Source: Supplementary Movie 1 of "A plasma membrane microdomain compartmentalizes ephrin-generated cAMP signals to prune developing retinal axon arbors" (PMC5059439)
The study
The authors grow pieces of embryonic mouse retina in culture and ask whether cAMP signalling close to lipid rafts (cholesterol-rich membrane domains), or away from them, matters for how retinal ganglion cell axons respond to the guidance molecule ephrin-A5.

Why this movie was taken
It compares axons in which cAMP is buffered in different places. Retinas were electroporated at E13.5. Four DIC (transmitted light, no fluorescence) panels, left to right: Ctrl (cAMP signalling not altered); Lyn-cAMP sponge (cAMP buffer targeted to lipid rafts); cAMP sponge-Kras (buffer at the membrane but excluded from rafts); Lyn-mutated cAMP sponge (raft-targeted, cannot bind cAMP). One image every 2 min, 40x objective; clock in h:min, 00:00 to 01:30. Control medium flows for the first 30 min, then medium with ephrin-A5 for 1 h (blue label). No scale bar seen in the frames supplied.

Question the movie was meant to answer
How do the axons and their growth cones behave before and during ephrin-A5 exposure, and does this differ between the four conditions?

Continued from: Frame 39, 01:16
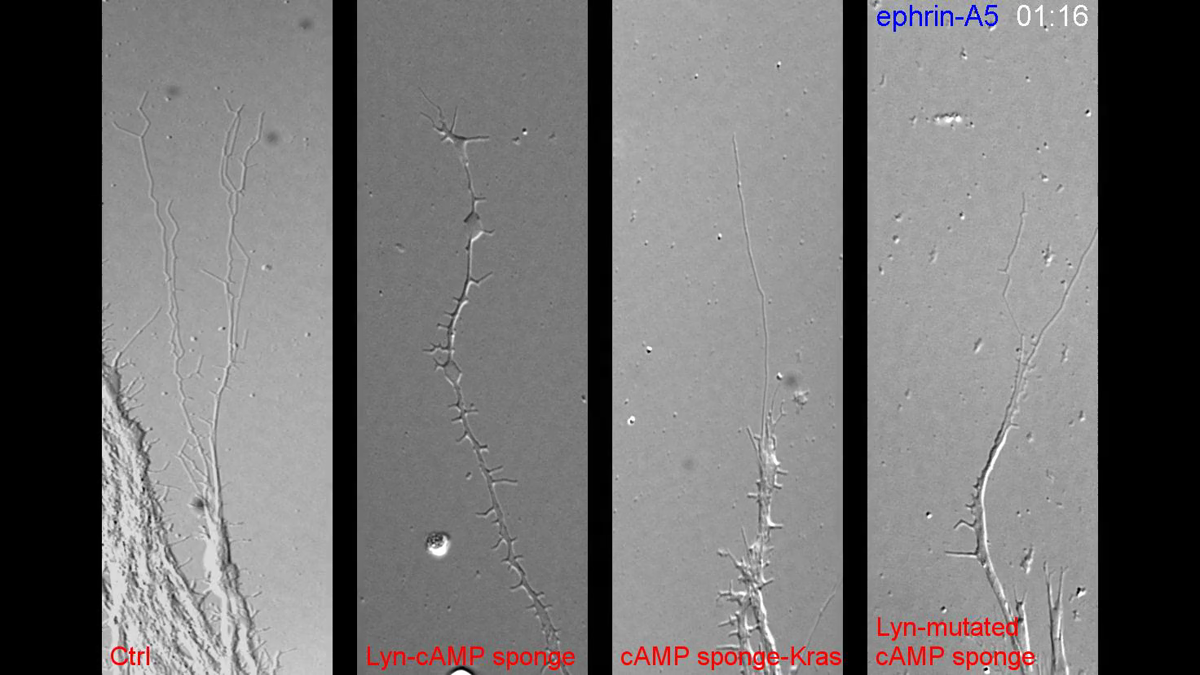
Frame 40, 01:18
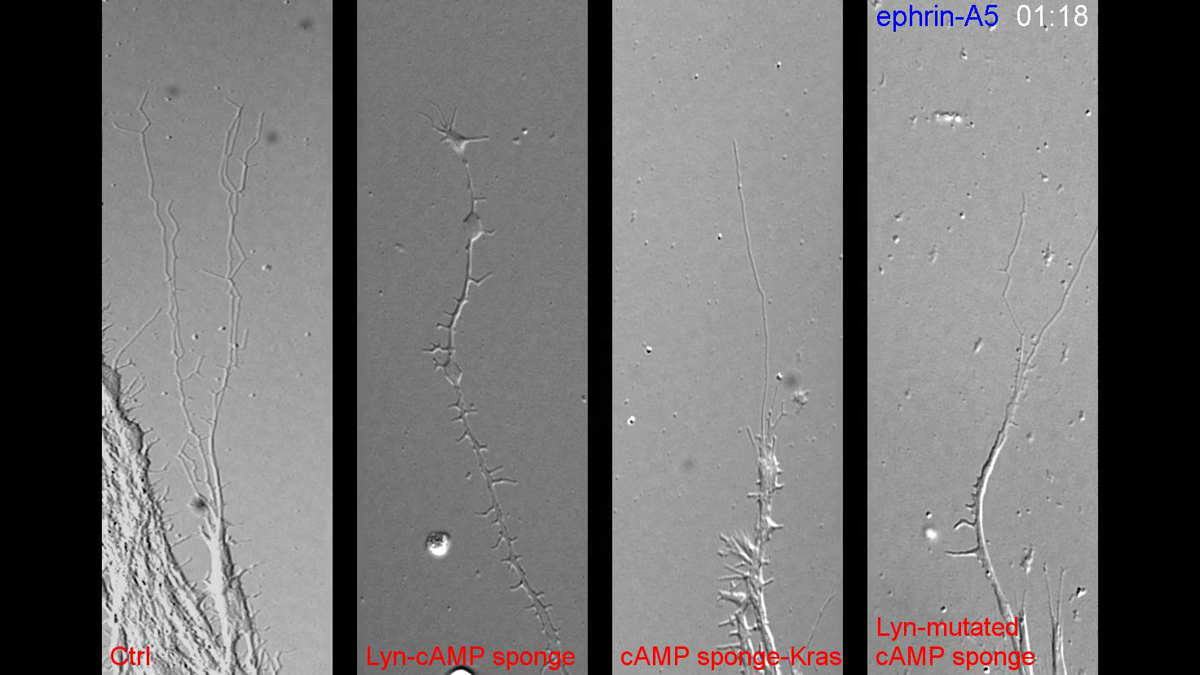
Under ephrin-A5, the control axons now mainly rearrange the strands left by their emptied shafts, as the swollen end slips only slightly farther back. Along the right shaft, a side strand meets the main one midway, turning one long loop into two. Farther out, however, another junction opens rearward, and nearer the fork the thinned shaft splits into two strands. Merging at 01:16 was therefore not a steady forward zippering: contacts form and fail in both directions, probably as membrane adhesion competes with uneven tension. The distal ends barely move, so the outer attachments still hold.

The Lyn-sponge growth cone keeps its position and filopodia while its core fills into a small triangle above a narrower neck, probably a shift of membrane and cytoplasm forward, so it remains spared from withdrawal.

The Kras axon's long fibre shortens slightly from its tip, and a neighbouring process bristles more densely. The mutated-sponge axon barely changes, while the fingers of the lamella beside it thin further.

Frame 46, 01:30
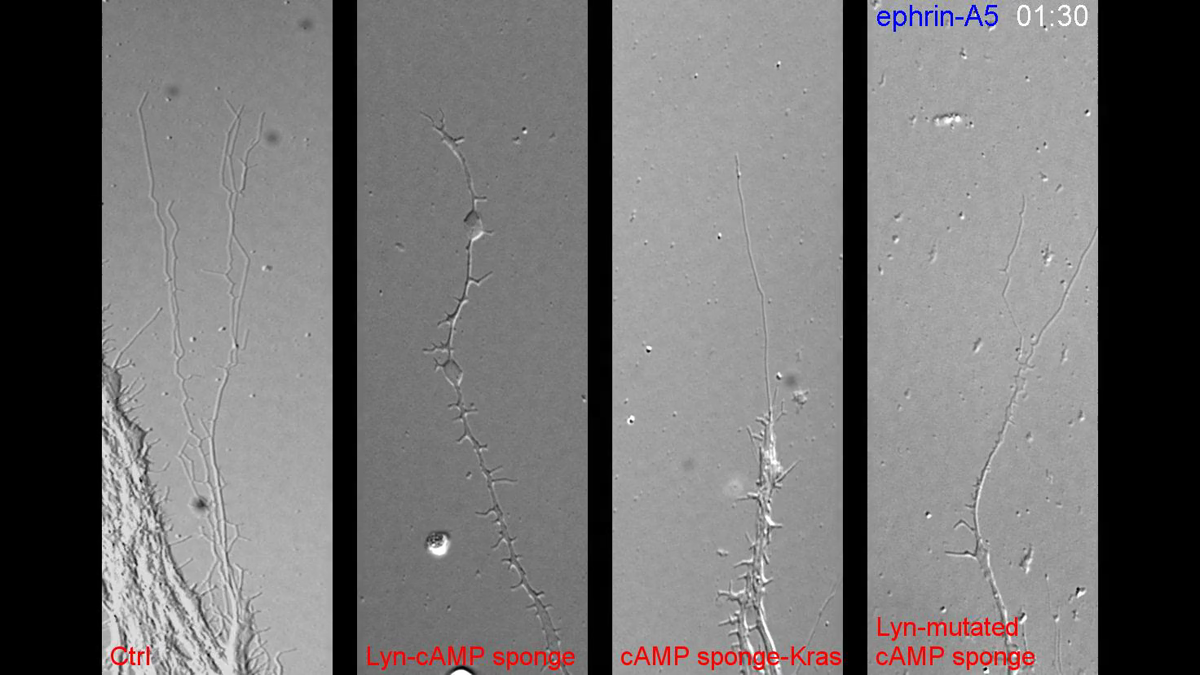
Sixty minutes into ephrin-A5, withdrawal continues in the control and mutated-sponge axons, while the Lyn-sponge axon loses growth cone volume with almost no loss of ground. The controls' swollen end slides steadily down and out of view, leaving separate, thin shafts. The left one's terminal fork is lost, though its far end still holds. The mutated-sponge axon's thick core also drains rearward, leaving a thin, uneven strand, and the lamella's fingers beside it disappear.

The Lyn-sponge growth cone's core travels back into the neck as a small swelling and disperses, leaving a slender tip with shorter filopodia and no sideways one. The forward filling at 01:18 was therefore transient, and this axon is spared withdrawal rather than collapse. Its shaft keeps its filopodia, and both webs along it persist.

The Kras axons show some recovery: the dense bristles low on the shaft give way to filopodial tufts seen successively farther forward, and the thick end advances slightly and sprouts new filopodia, although the long fibre ahead still shortens. A trailing growth cone climbing the bundle is a likely explanation. Together, these axons suggest that ephrin-A5-driven retraction needs cAMP signalling near rafts, but one Lyn-sponge axon cannot establish it.

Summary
Retinal axons extend when actin-driven protrusion and adhesion carry the growth cone forward and its rear consolidates into shaft. From 00:00 to 00:30, axons in all four conditions advance episodically, and their growth cones alternate between veils and filopodia; a second growth cone probably follows the leading Kras axon. Ephrin-A5 is known to shift this balance through EphA receptors, ephexin and RhoA (reviewed in PMC7407804). No collapse is visible at 00:32, but by 00:36 every growth cone has lost spread membrane and the Kras axon recoils far back, at least ten times faster than it grew. The Kras axon recoils again by 00:40 and 00:44, then nearly stalls and regains a little ground by 01:30. The mutated-sponge axon withdraws from 00:38 and drains further until 01:30. The left control axon starts slipping back by 00:42 and the right one after 00:44; both then withdraw steadily, about twice as fast as they had grown, passing their fork by 01:10. All three conditions leave thin fibres anchored near the old tips. The Lyn-sponge axon stops advancing and its growth cone shrinks, becoming slender by 01:30, but its shaft stays in place.

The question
The movie answers this partly. Before ephrin-A5, axons in all four conditions grow with spread growth cones (00:00 to 00:28), so neither buffer blocks outgrowth. During ephrin-A5, control, Kras and mutated-sponge axons collapse and withdraw (00:40, 01:04, 01:30), while the Lyn-sponge axon does not withdraw. It still loses its veil, stops growing and ends with a reduced tip, so it is spared retraction, not every response. The pattern suggests that retraction needs cAMP signalling near rafts and that buffering outside them is not enough to prevent it. The signal is reported to be a fall in cAMP confined to rafts (PMC10300027), so the Lyn sponge probably works by preventing that change. This movie has no axon without ephrin-A5, but in the study's second movie an unexposed control axon keeps a spread growth cone and extends for 70 minutes, so time in culture alone is an unlikely cause. However, each condition here shows only one or a few axons, and DIC reveals neither sponge expression nor cAMP.

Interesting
First, growth arrest and growth cone shrinkage occur without withdrawal in the Lyn-sponge axon, so these steps may be separable. At 01:10 its core even slips back a little between fixed filopodial tips, so contraction may be weakened rather than absent. Elsewhere, Slit1, or cAMP changes imposed outside rafts, collapse retinal growth cones without retraction (PMC10300027). I am moderately sure of the observation, less of the mechanism. Imaging actin, microtubules and RhoA activity in many sponge-expressing axons would test it.

Second, two small webs form between filopodia along the Lyn-sponge shaft, first visible by 00:46, full by about 01:02 and still present at 01:30. They precede the final emptying of the tip, so they do not simply store cytoplasm displaced then; local actin assembly or early branch sites remain possible. I am sure they form, but unsure why. Membrane and actin reporters, followed for longer, could distinguish these.

Third, the Kras axon recoils in abrupt steps and then stalls, whereas the controls withdraw later and for longer; late filopodial tufts seem to climb the Kras bundle (01:18 to 01:30). Non-raft cAMP could affect adhesion or contraction, but axon-to-axon variation or the accompanying axons could explain this; confidence is low. Traction force microscopy of isolated axons, with and without myosin II inhibition, would help.

